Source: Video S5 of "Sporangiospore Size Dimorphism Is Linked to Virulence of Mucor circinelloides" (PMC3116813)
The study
The authors compare asexual spores (sporangiospores) of different sizes from the two mating types of this fungus, which can cause mucormycosis. They examine spore growth, behaviour with host cells, and virulence in animal hosts.

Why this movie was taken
It is one of three co-culture movies, of large spores, small spores, and isotropically grown spores. This one uses the third kind: spores of the (+) mating type (probably strain NRRL3631; not stated for this movie) first grown in liquid YPD medium for about 3.5 h, until they were similar in size to the large (−) spores. They were added to cultured J774 mouse macrophages in a 6-well plate, and imaging began immediately. Single greyscale transmitted-light view, with no fluorescent marker. Images were taken every 30 s; whether every image is kept in the movie is not stated. No clock or scale bar is visible in the frames provided.

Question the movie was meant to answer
When pre-grown spores and macrophages are cultured together, how do they interact, and what happens to each over time?

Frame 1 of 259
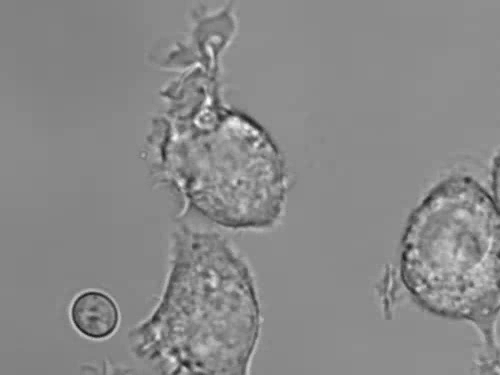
Two organisms, a fungus and the phagocytes that would normally clear it, meet here before either has visibly acted on the other. The *Mucor* spore is the smooth, round, sharply outlined cell lying free beside the macrophages. Its 3.5 h in YPD should have broken dormancy: a spore takes up water, restarts metabolism and adds wall evenly all round (isotropic growth) before it polarises and pushes out a germ tube. It has no germ tube yet, and at a bit under half a macrophage's width it is a large but plausible meal.

The J774 macrophages look alive and adherent. One shows a large, pale, round nucleus amid granular cytoplasm. The upper cell carries folded ruffles and a long extension at one end, and the lower cell has a ruffled margin on the side nearer the spore. Such protrusions are generally actin-driven and sample the surroundings; a single frame cannot show whether that margin is responding to the spore or is there by chance.

Macrophages normally bind wall sugars through surface receptors, wrap membrane around the particle and acidify the resulting phagosome. The experiment asks whether they can engulf an already swollen spore, and whether uptake then stops it from germinating or the growing fungus damages its host.

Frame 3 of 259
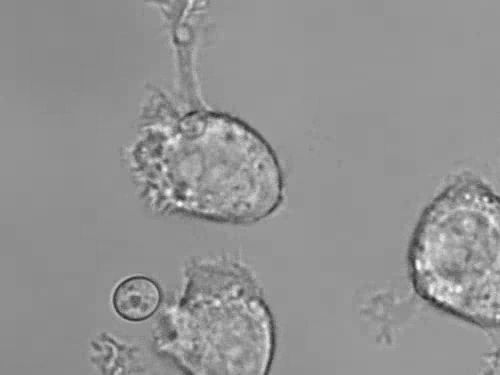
The spore has come almost up against the lower macrophage, so first contact may be starting, though the frames do not resolve firm attachment or a membrane cup. The spore has no motor of its own, yet it shifts toward the macrophage, mostly in the second step, while the macrophages shift differently, so drift of the whole field cannot explain it. Fine processes may be reeling it in, or fluid movement may have nudged it; no tether is clear. The spore keeps its size and has no germ tube.

The macrophages remodel far faster. The lower cell's granular cytoplasm withdraws behind a thin, largely organelle-free lamella with a spiky fringe, probably filled with branched actin. The upper cell gathers its ruffles on one side while the opposite margin becomes smoother, and its long extension straightens, suggesting tension between the cell body and a distant anchor. Because this cell also ruffles without touching the visible spore, ruffling alone is not evidence of spore recognition.

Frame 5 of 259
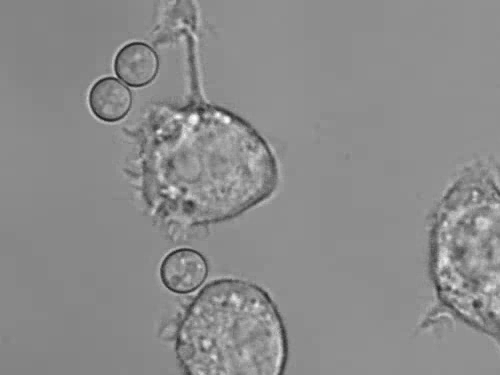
Free spores are being delivered to the macrophages by movement of the medium. A touching pair sweeps in beside the upper macrophage, travelling more than two spore diameters in one step and turning as a unit, while the adherent cells barely move. The first spore also shifts the same way, by about one diameter, and now sits against the top of the lower macrophage, in the gap below the upper one. This weakens my earlier suggestion that fine processes were reeling it in. All three visible spores remain round, without germ tubes, so fungal growth does not explain their travel.

The lower macrophage has withdrawn its lamella over two steps, leaving a smooth, rounded margin beneath the spore and no visible phagocytic cup. Contact therefore looks passive so far, though weak receptor binding could be invisible here. The right-hand macrophage pulls a spread veil into a narrow flap, then back to its edge, without a spore nearby; this probably reflects routine actin turnover and exploratory retraction. The upper cell's tether thins while its opposite-facing ruffles persist.

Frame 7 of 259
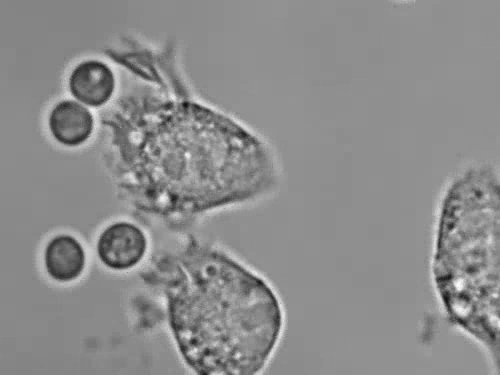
The lower macrophage loses its spore, which confirms that their contact was never a firm grip. The spore slides about one and a half diameters away, its outline intact and with no cup around it. The touching pair also moves outward, yet a fourth, slightly oval spore comes in the opposite way, toward the cells. A single current carrying everything along, as I implied earlier, therefore isn't enough; local eddies or spores lying at different heights are more likely. None has a germ tube, and their darker look mostly reflects a focus change.

The macrophages answer with new protrusions. The upper cell spreads a thin lamella with pointed processes close to the pair, and the lower cell, smooth two frames ago, rebuilds ruffles on its spore-facing side. Receptor sensing could bias this actin growth, but spontaneous cycling remains possible. The upper cell's long extension shortens and tilts, mainly in the second step, into a splayed, spiky stump, probably because its far anchor let go and contractile tension drew it in.

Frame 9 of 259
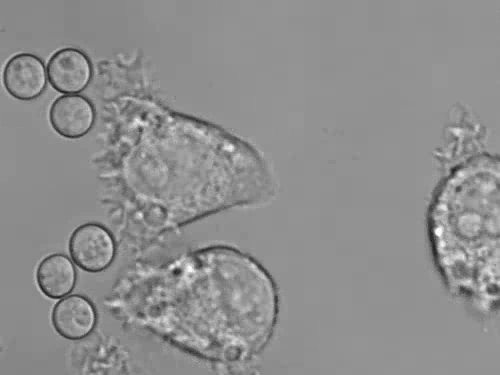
Spores are gathering into clusters beside the macrophages, while the two nearest macrophages polarise toward that same side. The oval spore meets the first one, then a newcomer completes a lower trio; another newcomer joins the upper pair. Once touching, spores stay together despite small shifts and turns, so their walls probably adhere weakly, as swollen fungal spores often do, though shared flow or crowding could also hold them there. All six remain outside the cells and without germ tubes; their granular or vacuolar interiors show because focus sharpens.

The lower macrophage turns its ruffles into a tapered, spiky front aimed at its trio and keeps a smooth, rounded rear. The upper one carries a broad fringe of fine projections on its spore-facing side. Actin assembly at the front with contraction behind would produce this shape. Spore sensing is plausible but unproven: the right-hand macrophage also builds a ruffled tuft, away from these clusters, as its opposite tail retracts and its body rounds.

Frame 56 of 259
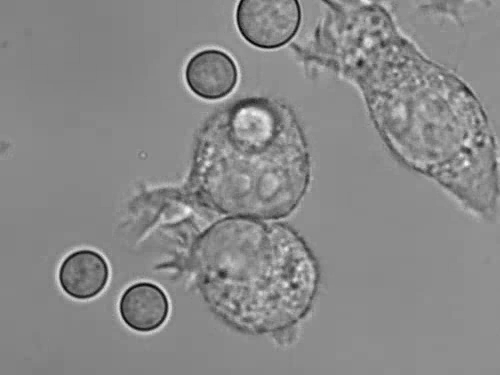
A macrophage has now very probably engulfed a spore, the first clear uptake here, and it does so in about two minutes. For some 20 frames spores only drift past, a trio even brushing the upper macrophage's broad lamella without being held. Then, at frame 32, a single spore touches this cell's smooth flank, away from its main ruffled front. Within one or two frames the flank bulges toward the spore and raises ruffles on either side of it, a local, cup-like response that fits receptor-triggered actin assembly. By frames 36–37 the spore lies inside the outline, apart from the nucleus with its two nucleoli. Later ruffles rise beside it again, but it stays with the cell as the cell moves. Its bright look is an effect of height or focus, not killing, and without a membrane marker full closure is inferred.

Uptake does not shut down exploration. The same macrophage builds a broad ruffled sheet from its side, toward the free pair. Its neighbour, which has come to press against it, loses a tuft at its far end and raises spikes on that side too, while the right-hand cell elongates, its ruffled front reaching an especially large spore.

The pair separates and the earlier trios are no longer seen, so any spore adhesion is weak. Visible spores remain round, without germ tubes.

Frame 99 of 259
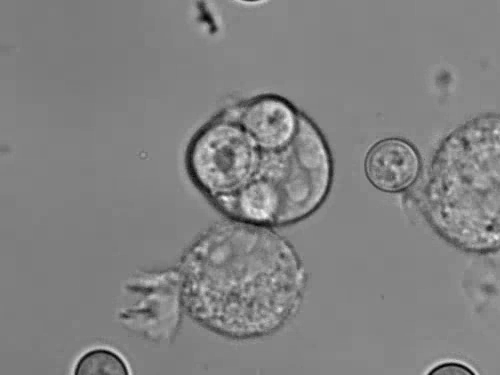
The upper macrophage has become a multi-spore phagocyte, now holding three spores after taking in two more almost together. At frames 60–62 it throws out a ruffled sheet, and an especially large spore and a smaller one come against that front. By frame 67 a thin membrane collar wraps the smaller spore while the large one is pressed to the same side, and by frame 69 both lie within the outline, about four minutes after contact. The spore eaten earlier is displaced and appears as the small bright body, seen off its widest plane.

The cargo bulges the cell's border, while the nucleus with its two nucleoli is flattened against the opposite side. That crowding makes true engulfment much more likely than spores lying on top. The cell rounds and loses nearly all its ruffles as soon as it is full, probably because membrane and cortex are stretched around the cargo. It still looks intact, and no spore shows a germ tube, though that does not prove they are dead or arrested.

The spore-free neighbour behaves quite differently. It keeps switching its ruffled sheet from one side to the other, reversing polarity, but spores passing close to that front drift on uncaptured. Proximity alone does not secure uptake. The right-hand macrophage, rounded now, is just touching a spore with fine projections.

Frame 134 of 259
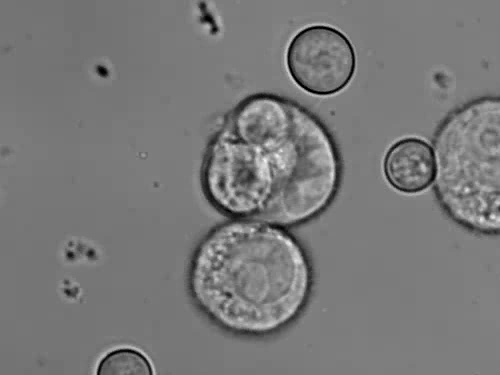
The upper macrophage is storing its meal rather than visibly destroying it. The two spores taken in last stay sharp, and at their best focus both keep round, continuous walls and granular contents, with no clear enlargement or germ tube. The nucleus remains pressed to the far side. The bright granular zone wedged between it and these two spores lies where the first, smaller spore was last seen. It probably contains that spore out of focus along with crowded organelles, so fading from view here is not evidence of digestion. The large spore's ragged final outline is likewise a focus effect, not wall breakdown.

The lower macrophage retracts its ruffled sheet within a few frames and then stays round without capturing anything, exposing a nucleus with a prominent nucleolus. It looks intact, so this is probably cortical contraction rather than death.

The right-hand macrophage now holds its spore flush against its membrane. That contact lasts, suggesting real adhesion, but no enclosing cup appears: binding has not yet become uptake. A particularly large free spore lies nearby, also ungerminated.

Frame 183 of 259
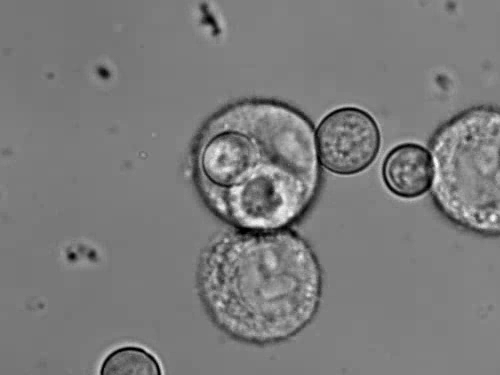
The upper macrophage has turned its cargo around inside itself without breaking it down. The sharp smaller spore has moved from one end of the cell to its flank, and the larger one now sits against the neighbouring macrophage. The nucleus stays pressed to the opposite side, so the contents shift roughly as a unit. Cytoskeletal pulling on the phagosomes or rolling of this poorly spread cell could do this, and the movement supports true engulfment. Both walls look continuous when sharp, with no germ tube. The large spore's outline reads about a fifth wider than when it was free, but the smaller one's apparent width wanders nearly as much with focus, so swelling inside the cell is possible, not shown. Its dark centre may be a vacuole, but it too changes with focus. A third round outline shows beside the smaller spore around frames 160–170, most simply the first-eaten spore coming back into focus.

A large free spore, probably the one nearby earlier, comes to rest against this macrophage from about frame 161 and stays there, yet no cup forms. The right-hand macrophage likewise still holds its spore without engulfing it. All three macrophages are now rounded and nearly ruffle-free, including the spore-free one, so a full cell cannot alone explain stalled uptake; reduced protrusion, perhaps from culture stress, probably contributes.

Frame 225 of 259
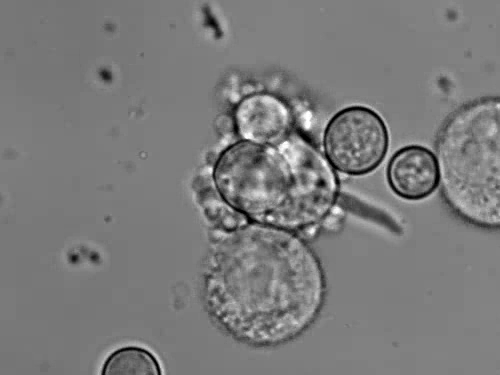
The spore-laden macrophage is now failing, probably dying, and a spore in its complex has very probably germinated, apparently just before the collapse begins. From about frame 195 the cell's border is drawn into a corner beside the attached external spore, and at frames 207–208 a short, pointed projection breaks the outline there. Over the next one to three frames the body contracts tightly around its spores and throws out blebs all round. Blebs form where membrane detaches from a contracting actin cortex. With contraction they suggest apoptosis, but no death marker is present; the nucleus is still seen as a pale disc at first and then lost, so I cannot confirm its condensation.

The projection continues at the same place as a broad, blunt rod, which swings and lengthens to about one and a quarter large-spore diameters. Such a rod is most likely a germ tube, though the first spike alone could have been a strand of membrane. Its base stays with the macrophage while the external spore, round and complete, comes away from it, so the parent is probably an engulfed spore, still hidden. A round, bright third spore shows between the other two as the cell tightens. If so, engulfment did not stop fungal growth, and my "storing its meal" reading was too benign.

The other two macrophages, one spore-free and one still only touching a spore, remain unblebbed, so general culture stress is a weaker explanation. Internal growth, stretching or fungal products could all contribute.

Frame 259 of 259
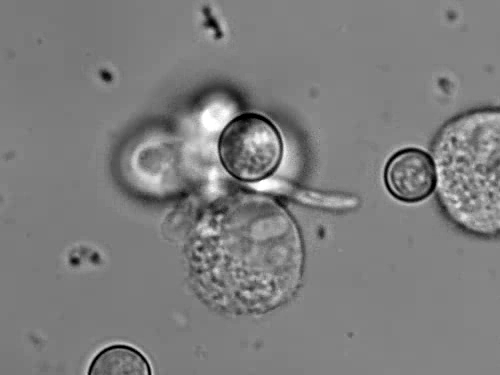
The fungus now has the upper hand: the spore-laden macrophage is breaking apart as a germ tube grows out of it. In about 13 minutes the rod lengthens to roughly one and a half times its earlier reach, about two large-spore diameters, which makes a germ tube, extending by tip growth, much more secure. As the cell opens, the tube can be followed inward through the clear region to the remains between the spores, not to the large spore, which lies apart. Its parent is still hidden; the smaller spore or the third one, last seen there, could be it. The large external spore moves about separately from the tube, with a complete round wall, and only at the end comes to lie over the wreck, so it is an unlikely parent.

The macrophage's tight outline gives way over a few frames, from about frame 252. The large and smaller spores move apart, granular remains lie between them, and a smooth, clear balloon swells around the tube's base. Such ballooning suggests water entering through failed membrane, so I would now favour lytic death, perhaps following apoptosis. Piercing or stretching by the fungus is plausible, but no puncture is visible, and blebbing came well before this collapse.

The lower macrophage is briefly drawn into a peak toward the wreck, then rounds up again, probably through adhesion, as the complex tips out of focus. It and the right-hand cell stay intact, and the latter's bound spore remains unengulfed and ungerminated.

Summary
*Mucor* spores reach the macrophages passively, while macrophages explore with actin-driven ruffles; uptake, storage and host failure then follow in one cell. Times assume every 30 s image was kept. Spores drift, cluster and separate without germ tubes (frames 1–9, first 4 min). One macrophage takes in a spore at frames 32–37 (about 16–18 min) and two more, one especially large, at frames 61–69 (30–34 min). The three spores flatten its nucleus, keep continuous walls where they can be seen sharply, and move around inside it through frame 183 (91 min), by when all three macrophages are rounded and almost ruffle-free. At frames 207–208 (about 103 min) a pointed projection breaks the loaded cell's border; within one to three frames the cell contracts and blebs. The projection continues as a rod that lengthens about 1.6-fold between frames 225 and 251, very probably a germ tube, and the cell breaks apart from about frame 252 (126 min). The sharp spore above the tube in the final frame is the large external one, which moved about separately, so the tube's parent is more probably an engulfed spore, though it is never seen directly.

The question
The movie answers partly. Macrophages can take up pre-grown spores, but contact often stops at binding: one spore stays against the right-hand macrophage from frame 134 to 259, and a large one rests on the loaded cell from about frame 161, without a visible cup. No engulfed spore is visibly broken down. A spore in the loaded macrophage's complex very probably germinates, so macrophage contact did not stop all fungal growth, while several other spores never germinate. In peritoneal macrophages, by contrast, engulfed pre-swollen *Mucor* spores were held back from swelling and germinating (PMC10849972). The loaded macrophage blebs and breaks apart; its spore-free neighbour and the spore-binding cell stay intact. The order, projection first and blebs just after, fits germination triggering the collapse, but one death, no viability marker and a hidden parent spore cannot prove it. In the companion small-spore movie, the spores seen inside macrophages show no germ tubes.

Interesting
Binding and engulfment separate. The right-hand macrophage holds a spore no larger than ones already eaten, and the spore left on the loaded cell is about as wide as the large one it ate was when free, so size alone probably does not block uptake; missing receptor signals or weakened actin could. I am fairly sure of the contact, less of the cause. Labelling actin and staining external spores with a dye that cannot enter cells would test this.

All three macrophages round up and lose ruffles, including the spore-free one. In the small-spore movie, spore-carrying macrophages still ruffle late in the recording, so long imaging is not enough by itself if conditions matched. A secreted fungal factor or nutrient loss could explain it. The change is clear, the cause unknown. Spore-free controls and spore-conditioned medium, imaged alike, would separate these.

The loaded macrophage blebs, then ends with a clear balloon around the tube, suggesting apoptosis followed by lysis, or direct mechanical damage. In the large-spore movie a macrophage instead stretches as a sleeve over a growing tube for many frames, without obvious blebbing, then collapses abruptly, so a germ tube need not cause blebbing. I am moderately sure of death, unsure of its route. Annexin V, a membrane-impermeant DNA dye and a membrane marker, with killed spores or beads of equal size, would separate germination, rupture and crowding.

